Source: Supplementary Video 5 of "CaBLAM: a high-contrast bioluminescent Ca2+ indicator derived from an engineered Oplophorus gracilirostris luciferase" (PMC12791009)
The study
The authors engineer CaBLAM, a luciferase-based calcium indicator that makes its own light when given a luciferin substrate, so no excitation light is needed. They test it in cultured cells, mice and zebrafish larvae.

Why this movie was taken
It is a proof-of-principle test of imaging, rather than only counting, the light from a larva. One 5-day-old Tg(elavl3) larva, expressing CaBLAM in most postmitotic neurons, was soaked in the substrate vivazine (1:100). Larvae were mounted in agarose with the tail freed. An uncooled, unintensified machine vision camera took 83 exposures of 30 s each (41.5 min), binned 4 x 4. Grey level is emitted light, which depends on calcium, sensor amount and substrate. The caption says 'pixelwise standard deviation'; the 83 frames look like the exposures used for that calculation, but this is unsure. One panel; no clock, scale bar or labels.

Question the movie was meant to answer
What can a simple camera resolve of the larva's emitted light, and does its position or shape vary between exposures?

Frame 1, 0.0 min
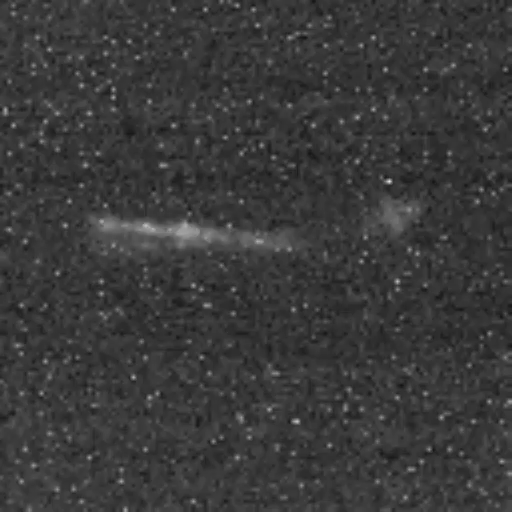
The system is a 5-day-old zebrafish larva whose neurons make their own light. The elavl3 promoter puts CaBLAM in most postmitotic neurons of the brain and spinal cord. Vivazine is a protected luciferin that tissue esterases slowly release; the luciferase oxidises it, and calcium binding to the sensor raises the light output. When neurons fire, calcium enters, so active circuits should glow more, although sensor amount and substrate delivery also set brightness. In larvae generally, spinal circuits drive swim bouts lasting a fraction of a second, so each 30 s exposure sums any bouts with the rest between them. The test is whether this light forms an image, and whether its shape changes as the freed tail moves.

At the start, the larva already emits enough light to form a narrow, nearly straight, uneven band, brightest near its middle, with a fainter haze along one side. Its elongated form fits light from the body axis, probably including spinal cord, but no cells or brain regions can be resolved. A dim patch lies apart, beyond one end of the band; it may be another part of the larva, but its identity is unclear. The scattered sharp specks are probably sensor noise, not neurons. One exposure cannot separate high calcium from abundant sensor or substrate.

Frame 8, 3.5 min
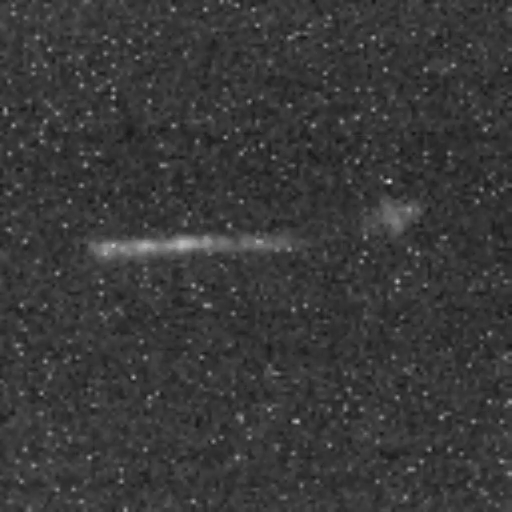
The larva has swung its free tail to a new resting angle. The end of the band farthest from the separate patch moves sideways while the end nearer it barely shifts, so the far end is probably the tail tip and the near end lies close to the agarose. The patch stays put, which fits tissue held in the agarose, perhaps the head.

The swing is not smooth: the tail is sharp at 0.5 min, doubled at 1.0 min, already across by 2.0 min, blurred at 2.5 min and sharp again at 3.5 min. Doubling suggests the tail rested in two postures within one exposure, probably switching by a brief movement. The haze in the first note is therefore better read as a second tail position. The band is brightest when narrow, so its flicker partly reflects light spread by motion, not calcium alone. Three brighter segments keep their spacing along the tail, suggesting a lasting tissue pattern, perhaps sensor abundance, rather than transient firing.

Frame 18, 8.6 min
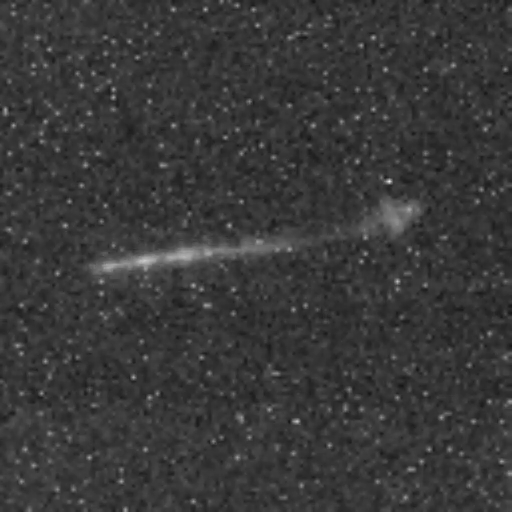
The larva does not hold one posture here. It carries its tail on in the same direction to 4.0 min, swings it back by 5.6 min to nearly the side it started from, then returns by 6.1 min. The fan of light at 5.1 min, widening toward the tip, spans most of the path of that backward swing, as expected if the tail hinges near the agarose. The tail then creeps the other way until 8.1 min and jumps further, by about 5 degrees, in the 8.6 min exposure. Spinal motor circuits probably drive the quick shifts through brief muscle contractions; the creep may be changing muscle tone. The three brighter segments travel with the tail and keep their spacing, which strengthens the case for a lasting tissue pattern.

A faint curved bridge now joins the tail to the separate patch, so both very probably belong to one body axis, with the patch in the head or anterior trunk. The bridge and patch brighten together and mostly gradually: by 8.6 min the patch gives about a third more light than at 3.5 min and the bridge about twice as much, most of it before the last tail jump. Luciferin reaching the agarose-covered tissue probably explains this better than one change of posture, though higher calcium or a slight roll could contribute.

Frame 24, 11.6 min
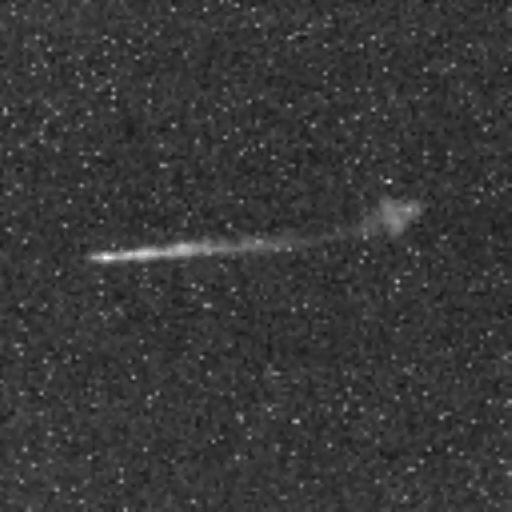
The larva keeps repositioning its tail, now in small back-and-forth shifts within a narrow range rather than one large swing. The tip moves one way by 9.1 min, returns by 10.1 min, spreads into a fan at 10.6 min, and settles sharp on the first side by 11.6 min. The fan, widest at the tip, has two ridges, which again fits a tail hinged near the agarose that rested in more than one posture during the exposure, probably with brief motor activity between rests.

At 11.6 min the segment nearest the tip becomes the brightest, although the middle led before. Summed across its width, however, the outer tail gives no more light than at 9 to 11 min. Its light is concentrated on a narrower line, as expected of a still, well-focused tip, so this is not evidence of local firing.

The head-side patch changes little from 9.1 to 11.1 min and then brightens by about a tenth at 11.6 min, when total tail light does not rise. A body-wide calcium or substrate surge does not fit that difference. The bridge persists through these shifts at nearly the same brightness, so its light does not depend on one tail posture; substrate spreading along the covered trunk remains a likely cause.

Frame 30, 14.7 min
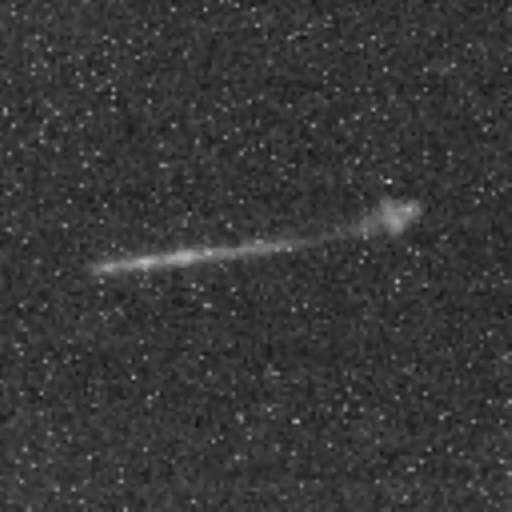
The larva makes one excursion and returns, then settles its tail into a new posture. The tail rests sharp at 11.6 and 12.1 min, blurs toward one side at 12.7 min, and is back in almost the same place by 13.2 min. A single sub-second bout would add little to a 30 s exposure, so the tail probably spent some of that time away, through a held bend or repeated bouts. From 13.7 to 14.7 min the tip shifts toward that same side, broadening at 14.2 min; slow muscle relaxation or several small movements could do this.

The tip-side segment looks dim during the blur and after the later shift, yet its light summed across the tail stays nearly constant. The dimming is therefore mostly spreading, not a fall in calcium.

The head-side patch does change: it brightens by roughly a sixth between 11.6 and 12.7 min, drops back part of the way at 13.2 min, and is again well above its 11.6 min level by 14.7 min. The bridge brightens and partly falls back with it. The brief peak coincides with the tail excursion, so neural calcium could have risen as the larva moved, but a slight roll of the head would look the same, and one event cannot decide. The lasting part of the rise fits luciferin continuing to reach the covered head and trunk.

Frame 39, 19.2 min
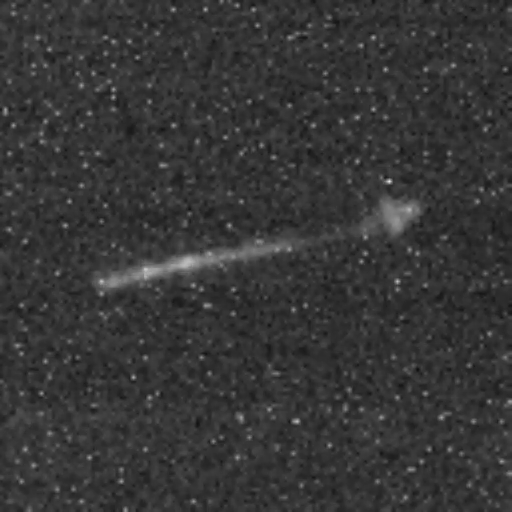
The larva makes small adjustments to its tail, then carries it to a new resting angle, pivoting near the agarose. From 14.7 to 17.2 min the tip drifts back and forth within a narrow range. At 17.7 min it dims and fans out, with most light still at the old side and a weak haze toward the new one. By 18.2 min the tail lies sharp on that new side, and it is slightly further over at 19.2 min. The larva probably moved late or only briefly occupied the new side during the 17.7 min exposure. Brief spinal motor bursts or slower changes in muscle tone could both do this.

The tip-side light is strong at 16.2 and 18.2 min, at two different angles, but softens at 19.2 min. Stillness and focus therefore explain it better than bend angle, though local calcium remains possible; the sharp point now at the tip is a fixed camera speck. The head-side patch and bridge persist without obvious fading, so substrate is still reaching the sensor.

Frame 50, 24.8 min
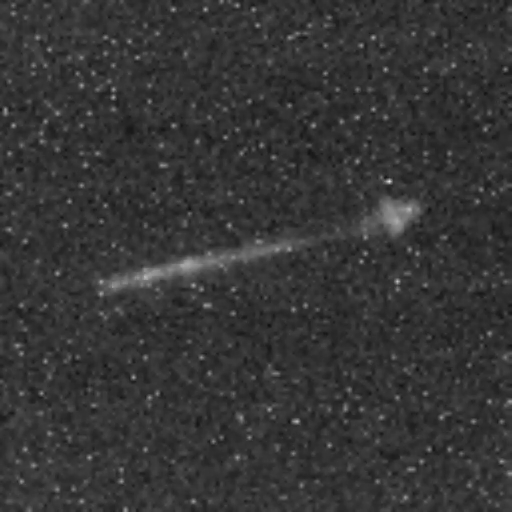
The larva now mostly rests, holding its tail near one posture for more than five minutes with only slight shifts of the tip. The tip edges back toward its earlier side by 22.3 to 22.8 min, where the tail is narrow and sharp, and moves out again at 23.3 min. At 24.3 min the outer tail broadens once more toward the earlier side before returning by 24.8 min. Small changes in muscle tone or weak motor bursts could do this. Brief bouts that return the tail to the same place would barely alter its outline in 30 s, so stillness here does not prove silent spinal circuits.

The tail keeps glowing with its segments in the same places, so much of this light probably reflects resting calcium and sensor abundance, not large movements. The outer half looks soft at 24.3 and 24.8 min, mainly because its light is spread by motion or tilt, but the tail as a whole also gives about a tenth less light by the end of this interval. The head-side patch does the opposite and brightens by about a tenth, mostly between 22 and 23 min. Opposite trends argue against one body-wide change in calcium or oxygen. Substrate running down in the exposed tail while still building up in the covered head is a likely explanation, though a local calcium change cannot be excluded.

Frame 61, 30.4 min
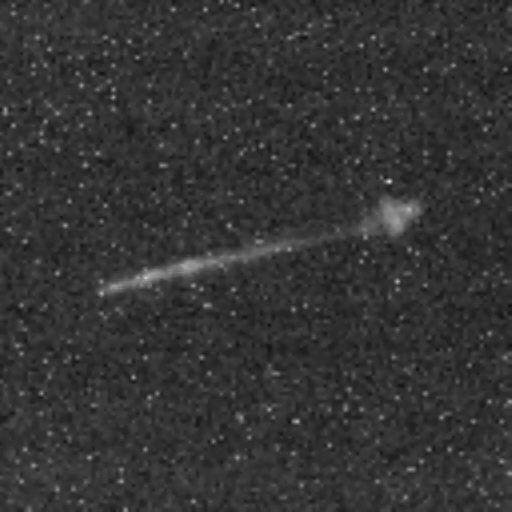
The larva makes one clear tail excursion and then returns to rest. The outer tail moves slightly further over by 25.3 min, fans widely back toward its earlier side at 26.3 min, and is narrow and sharp at nearly its former angle by 26.8 min, while the head-side patch stays in place. The tip's light is spread almost evenly across about 10 degrees, so the tail did not simply flick once and rest; repeated bouts, a slow sweep or several held bends could each do this, and spinal motor activity probably drove it. From 27 min on only slight differences appear. This may be a quiet behavioural state, though bouts that return the tail to the same place would still be missed.

The outer half looks very dim in the fan and regains its definition, with its segments in the same places, when the tail sharpens. Most of that dimming is therefore spreading, perhaps with tilt, not a calcium fall. Over the whole interval the tail loses a further few percent of its light, whereas the head-side patch dips at 25.3 min and recovers to at least its former level. Light persists without large movements, so substrate and oxygen still reach the sensor. NanoLuc, a related type of luciferase, needs no ATP (PMC11878008), so a steady glow cannot by itself show how active the neurons are.

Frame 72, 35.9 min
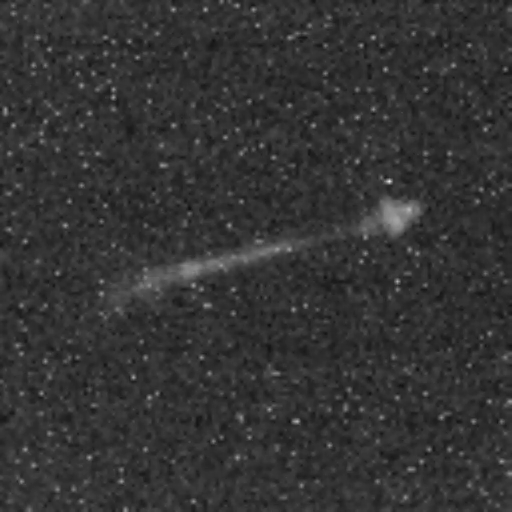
The larva ends its rest with two bouts of tail movement. At 31.9 min the outer tail fans widely to both sides of its resting line, and by 32.4 min it lies about 3 degrees further over, where it stays. The larva thus changed its resting bend again, probably through spinal motor bursts during that exposure. The tip blurs once more at 32.9 min, rests from 33.4 to 34.9 min, then broadens at 35.4 min and fans at 35.9 min, mainly back toward its earlier side. In both bouts the spread grows toward the tip and is much smaller at the bright middle segment, while the base stays narrow, so bending seems concentrated in the outer tail rather than at the agarose. In swimming larvae, side-to-side bends also grow toward the tip. Repeated bouts, held bends or slow drift could all give such fans, and one exposure cannot separate them.

The outer tail looks dim as its light spreads, but its summed light falls only slightly, so motion accounts for most of the change. The tail as a whole gives a little less light than at 30.4 min, while the head-side patch is somewhat brighter. Substrate can therefore not be failing everywhere, though it may be running down in the tail. The movements imply spinal motor activity, but no separate calcium signal can be read from them.

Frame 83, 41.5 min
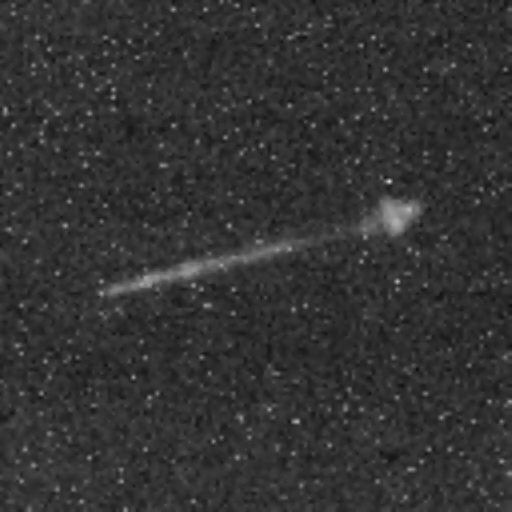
The larva ends its outer-tail movement and returns to rest. By 36.4 min the tail is already narrow and nearly straight again, lying within the earlier fan and close to its posture before it. The fan was therefore a temporary excursion, not the start of a lasting new bend; repeated bouts or a held bend that then relaxed would both fit. The outer tail shifts slightly and softens at 38.5 to 39.0 min and is back by 39.5 min, probably through a small adjustment by the axial muscles, and the posture then holds to the end.

The outer tail regains its brightness along the midline as it sharpens, although its summed light hardly changes, which again favours motion over a calcium fall. Light continues to 41.5 min, consistent with sustained luciferin release from vivazine, but not at a constant level. At nearly the same posture, the tail now gives about a quarter less light than at 20 min, whereas the head-side patch is still brightening and now matches the tail in surface brightness. Substrate running down in the tail while still building up in the covered head is a likely cause; calcium could also contribute. A simple camera can thus follow the larva's body axis, posture and coarse light pattern, but these exposures resolve no single neurons and cannot separate calcium from movement, sensor abundance or substrate.

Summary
A 5-day-old zebrafish larva makes light where CaBLAM, expressed in most postmitotic neurons, oxidises luciferin released from vivazine. Calcium raises the output, but sensor amount, substrate supply, posture and focus also shape each 30 s exposure. At 0 min the tail glows as an uneven band, apart from a dim patch that is probably head or anterior trunk. The tail swings to new angles by 3.5 min, back by 5.6 min, and further over at 8.6 min, pivoting near the agarose; a faint bridge to the patch appears as the patch brightens. Small shifts and fans follow, with another change of angle at 17.7 to 18.2 min. From about 19 min the larva mostly rests, but its outer tail fans at 26.3, 31.9 and 35.9 min, and the resting angle shifts slightly at 31.9 min. Spinal motor activity probably drives these changes.

Over the whole movie the patch brightens to a little more than twice its first level, and the bridge also more than doubles by about 15 min before levelling off. The tail holds its light to about 20 min, then loses about a quarter by 41.5 min.

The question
The movie answers this clearly for position and shape, and only partly for what the light means. A simple camera resolves the tail axis, coarse bright segments, a faint trunk bridge and a head-side patch, but no single neurons or brain regions. Tail angle differs plainly between 0.0, 8.6 and 19.2 min. Doubling at 1.0 min and fans at 5.1, 10.6, 26.3, 31.9 and 35.9 min show that it also varied within exposures, whereas 30.4 and 41.5 min are nearly alike. When the outer tail blurs, its light summed across the tail changes little, so most of the flicker is movement. Individual bouts cannot be timed. The movie cannot separate calcium from sensor or substrate. A standard deviation computed from these frames marks the sweep of the tail most strongly, and the patch and bridge more weakly through their slow rise.

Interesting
1. The head-side patch brightens while the tail later dims. Luciferin may reach thick, agarose-covered tissue slowly and run down earlier in the thin tail. The bright band begins a little over a third of the body length from the head end, close to where the agarose edge lies on another head-fixed larva in this study, which fits that idea. I am confident of the trend, but not of its cause; calcium or posture could contribute. Test it with longer pre-soaking, a freed head, paralysed larvae and a calcium-insensitive luciferase.

2. The tail clearly outshines the head-side patch at first, although most neurons lie in the brain, and by the end the patch matches it in surface brightness. The early contrast is therefore probably not fixed by neuron number or sensor abundance alone; substrate access fits best, with pigment, focus or light from outside the spinal cord also possible. The anatomy is only probable. Test it by overlaying fluorescence and brightfield images, injecting substrate and using larvae without the sensor.

3. Tail movements bring no clear rise in total tail light here. In the faster, intensified movie of another larva, a tail flick is followed by a rise in light along the body that fades over roughly 15 s in the tail. A single such rise could be diluted in a 30 s exposure and hidden by scatter of several percent. Test it with shorter exposures and simultaneous infrared video.

4. The resting tail angle moves mostly in one direction, by about 20 degrees, largely before 19 min, and then varies little. The larva may be settling after handling, or the agarose may be relaxing. I am confident of the shift but not of its cause. Test it with fast infrared video in several larvae, with and without paralysis.

